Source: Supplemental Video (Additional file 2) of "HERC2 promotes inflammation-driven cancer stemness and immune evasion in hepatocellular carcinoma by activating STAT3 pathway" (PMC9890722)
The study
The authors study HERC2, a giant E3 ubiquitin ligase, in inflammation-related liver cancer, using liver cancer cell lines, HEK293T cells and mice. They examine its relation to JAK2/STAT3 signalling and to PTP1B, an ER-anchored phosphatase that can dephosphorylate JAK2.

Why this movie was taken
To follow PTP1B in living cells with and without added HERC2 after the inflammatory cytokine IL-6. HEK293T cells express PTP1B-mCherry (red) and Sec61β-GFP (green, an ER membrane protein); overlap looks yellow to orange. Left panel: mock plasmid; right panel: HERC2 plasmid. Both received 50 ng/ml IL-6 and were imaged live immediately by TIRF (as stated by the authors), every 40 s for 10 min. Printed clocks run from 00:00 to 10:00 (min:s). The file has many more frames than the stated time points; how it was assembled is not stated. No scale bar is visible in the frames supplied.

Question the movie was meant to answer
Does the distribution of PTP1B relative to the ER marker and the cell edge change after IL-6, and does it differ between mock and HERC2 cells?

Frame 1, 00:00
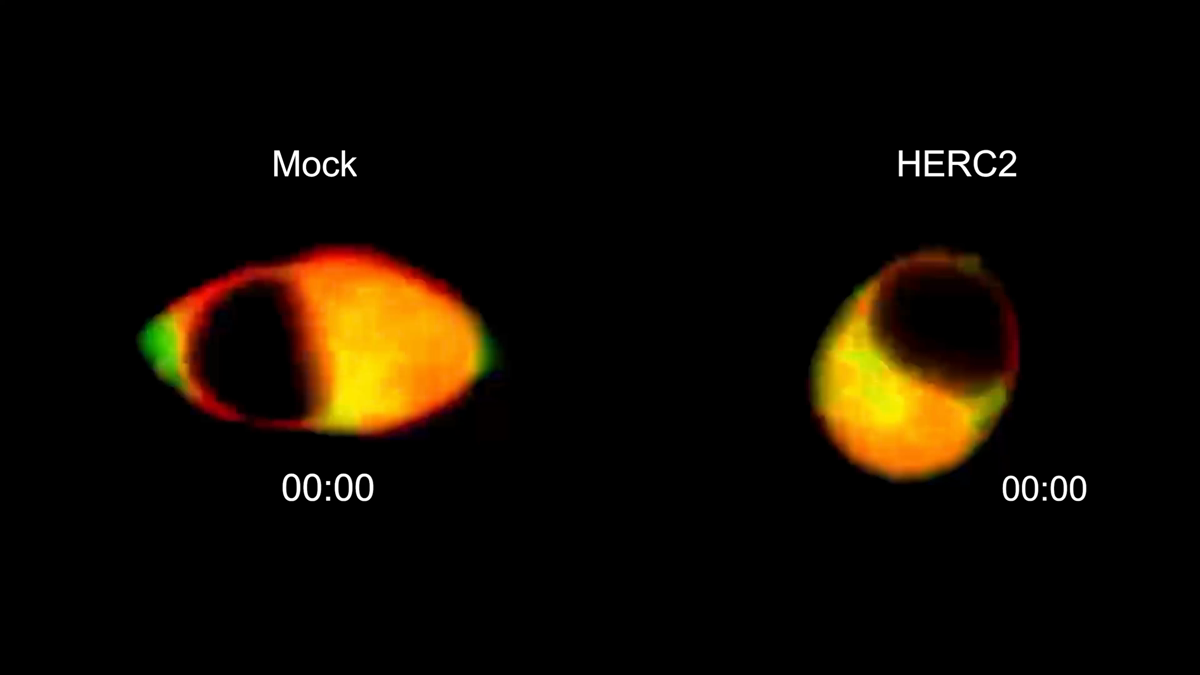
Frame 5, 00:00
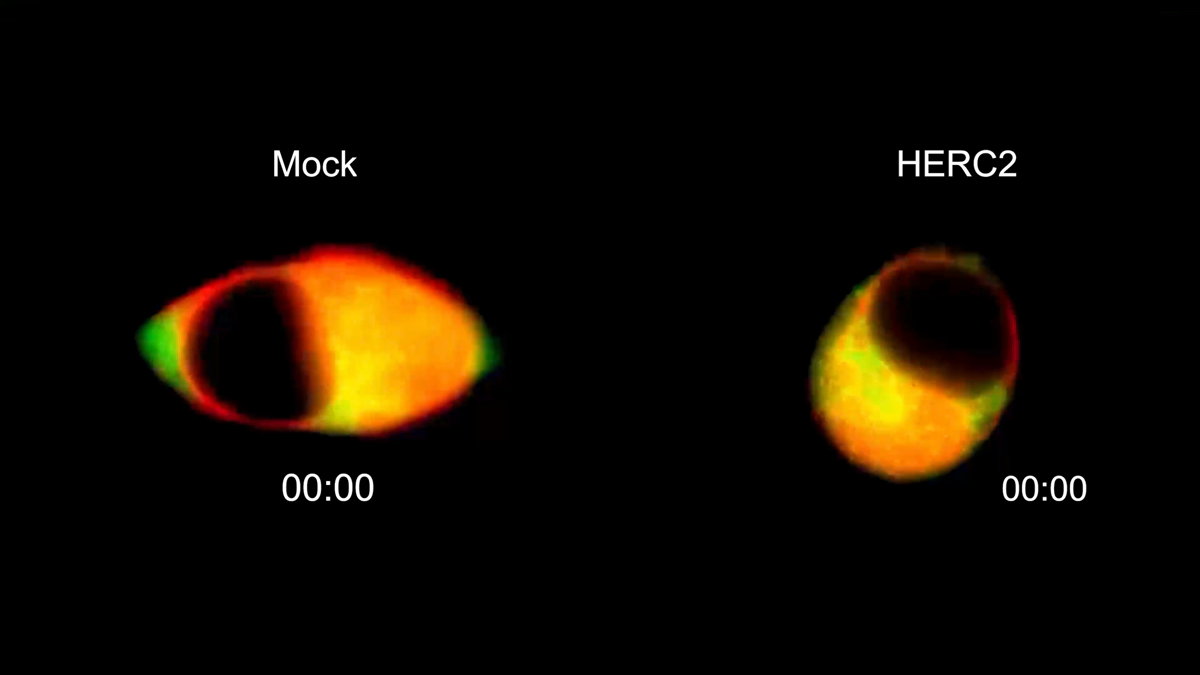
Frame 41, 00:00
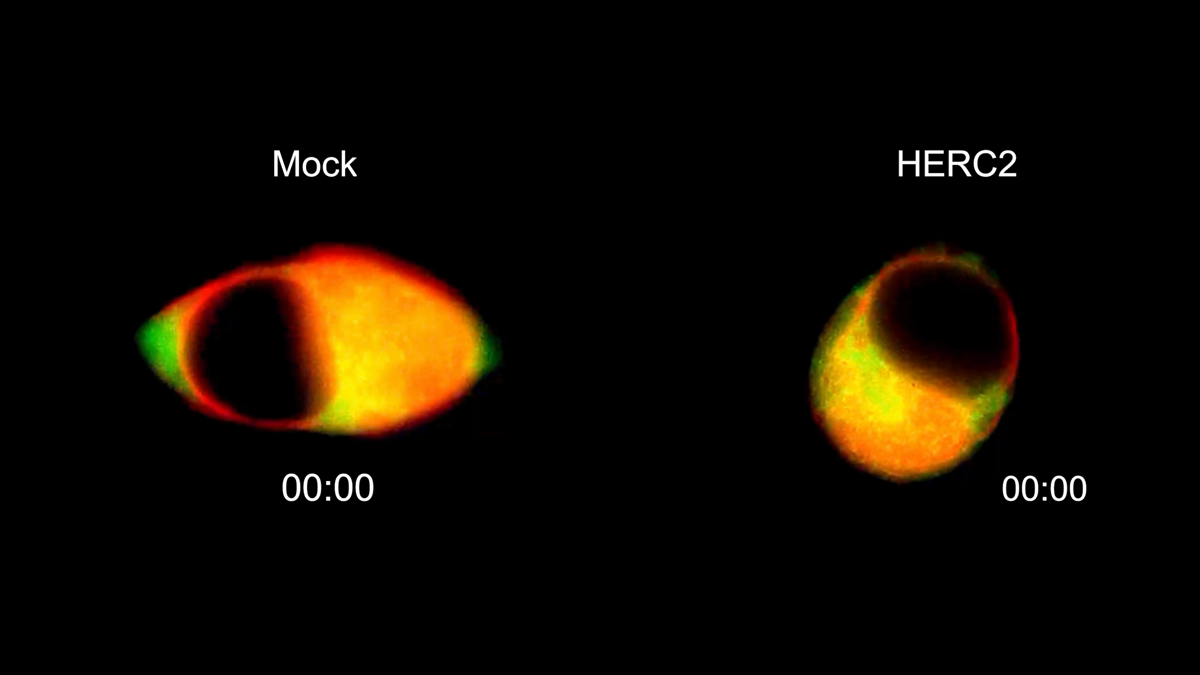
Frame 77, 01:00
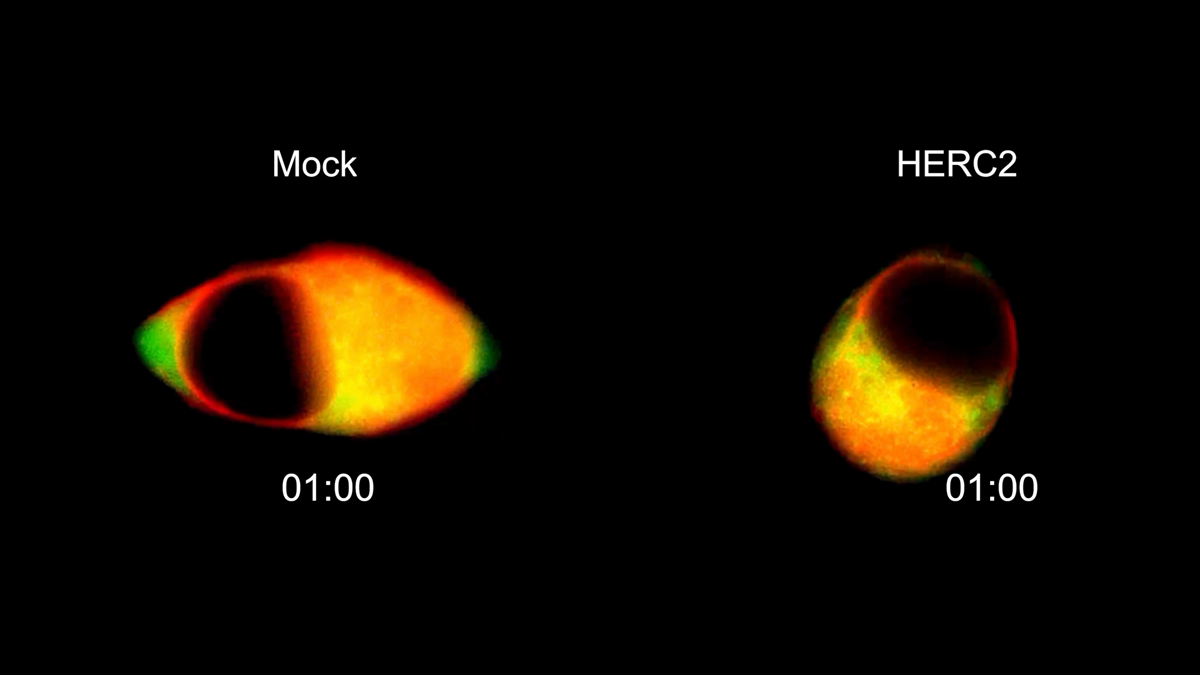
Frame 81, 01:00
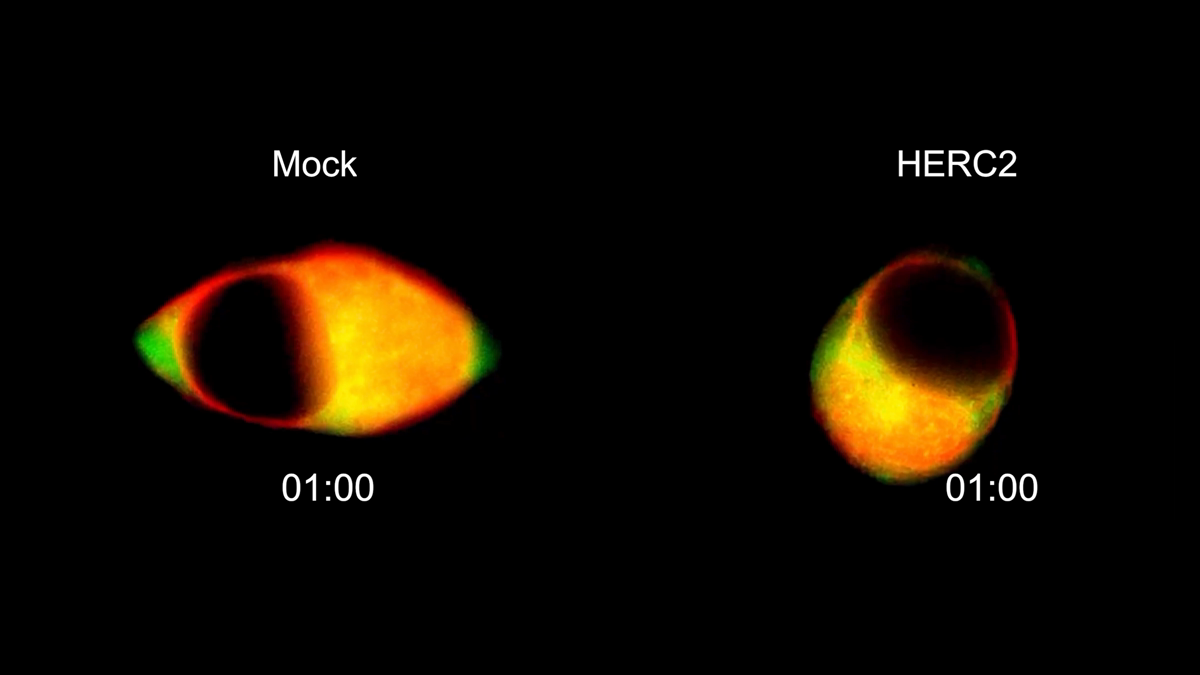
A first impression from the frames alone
The two cells have opposite radial order: PTP1B outermost along the mock sides, Sec61β outermost around much of the HERC2 cell. Seen: along the mock cell's long sides the outermost signal is PTP1B-weighted. In the HERC2 cell the flank, parts of the edge far from the nucleus, and the fringe beyond the nucleus have Sec61β outside PTP1B-weighted membrane, and these fringes look more complete late in the movie than at the start. The notes followed PTP1B gain at the edge but did not treat loss or exclusion of PTP1B from peripheral ER as a readout. Inference: added HERC2 might keep PTP1B out of peripheral ER. Cell shape, expression level or channel alignment could produce the same order, and most of the contrast is there at 00:00.

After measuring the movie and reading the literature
Green ER fringe spreads on HERC2 cell
In the single HERC2 cell shown, the ER marker comes to lie outside the phosphatase PTP1B along part of the edge, while in the single mock cell one of two tips gains PTP1B; both cells carry both kinds of edge, and the paper already presents this contrast.

PTP1B and Sec61beta both sit in the ER membrane, so where one lies beyond the other at the cell edge shows which protein occupies the outermost ER. The reader saw PTP1B outermost in mock and Sec61beta outermost in HERC2, and suggested that HERC2 keeps PTP1B out of peripheral ER.

First, what cannot be tested or went against it. There is one cell per arm, no other movie, no matched shape or expression and no IL-6-free control, so HERC2 as the cause is untested. Each cell carries both orders: 4 of 8 HERC2 sectors are net green at the end, and mock has 2 of 6 green sectors at the start and 1 at the end. Measured from the nucleus, the HERC2 flank PTP1B front does not recede after 01:00 while the Sec61beta front moves out about 5 px; 3 of 18 images failed in that test, and the gap there has no significant trend. This counts against PTP1B withdrawal.

What is seen. Mock long sides are PTP1B-weighted throughout; its left tip turns from green to red (-0.51 to +0.30) and its right tip stays green. In HERC2 the flank turns green (+0.05 to -0.60), as does the top-right cap, while the edge beside the nucleus stays red. The share of rim with green above red grows from 0.07 to 0.34 in HERC2 and falls from 0.16 to 0.10 in mock. Most of the HERC2 fringe therefore develops during the movie.

Channel offset is under 1 px, and red gain cannot make the pattern. Green/red balance does contribute (rho 0.90): after adjusting for it from 01:00, the whole-rim trend remains (0.78) but the flank trend does not reach significance (-0.39, p 0.15). The cell also moves about 20 px away from its green flank, although the gap opened first. Red is clipped and the first images are blurred.

The best reading is edge geometry plus outward spread of Sec61beta-labelled ER, motion and display balance; the authors' reading, that PTP1B fails to arrive, remains possible.

The paper already claims it. The text says HERC2 inhibits PTP1B translocation to ER-PM junctions, and Fig. 7F shows Sec61beta outside PTP1B at a HERC2 edge and PTP1B filling a mock tip. Fig. 7G-H fractionation supports this separately. Figs 6 and 9 and the supplement text add no radial data. Region-limited PTP1B access is known (PMC3360045, PMC3372476, PMC11236710). What remains new is only the mixed order within each of two cells.

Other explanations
1. HERC2 stops PTP1B from reaching the outermost ER (authors' reading), about 25%, cause untested. For: mock left tip gains PTP1B while the HERC2 flank red front does not advance beyond about 2 px; fractionation in Fig. 7G-H and binding only with the ER-targeting domain in Fig. 7I fit. Against: 1 cell per arm; mock right tip also stays PTP1B-poor; HERC2 nucleus-side rim stays PTP1B-rich.
2. Active PTP1B withdrawal in the HERC2 cell, about 4%. For: rim red falls 64 to 19. Against: that rim is defined by the outer of the two channels, so an advancing green edge alone lowers it; the nucleus-frame red front does not recede. The nucleus outline also grows (about 11,400 to 13,600 px), so this reference is imperfect.
3. Channel misregistration as whole cause, under 5%. Edge shift 0-0.8 px; mock is red-outermost on both long sides. Against this dismissal: an 8 px shift in both axes would cancel both HERC2 fringes, but none near that size is measured.
4. Red bleaching or gain as whole cause, under 5%. Tripled late red leaves flank at -0.15; nucleus-side red rises 88 to 113.
5. Green gain, focus or TIRF depth: real contributor (rho 0.90). For the flank alone after 01:00 it may be enough, since the adjusted trend is not significant; for the whole rim it is not.
6. Cell motion with the flank trailing: not excluded; the gap opened 01:00-03:00 when the right edge had moved 2 px.

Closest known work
Nearest: PMC9890722 (source, opened): same cells, probes and claim in Fig. 7F; differs in using selected edge crops without profiles. Left as new: only the within-cell mixture of orders and its time course, in 1 + 1 cells.
PMC3360045 (passages opened): ER-anchored PTP1B reaches plasma membrane substrates only at cell-cell contacts, co-imaged with Sec61; same region-limited access, no HERC2 or IL-6.
PMC3372476 (passages opened): PTP1B at tips of dynamic ER tubules and in TIRF; no HERC2.
PMC11236710 (passages opened): ER-PM contact gradient gives PTP1B more access at the back of migrating cells; no HERC2.
PMC6742417 (title and abstract opening only): nanodomains in peripheral ER tubules; background.

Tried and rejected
First radial script cut the cells; discarded. Ray radii in a check jumped near the nucleus and its fit failed; replaced by mask-distance sectors. Static shift and red gain simulated and rejected as whole causes. G/R adjustment: whole-rim trend survives; flank trend survives over all images (-0.55) but not from 01:00 (-0.39, p 0.15). Nucleus-frame test went against PTP1B withdrawal, which my first report left open at 10%; lowered. In that test 3 of 18 HERC2 images failed segmentation (nucleus area under 250 px) and are in its printed correlations. P values are descriptive, since images of one cell are not independent.

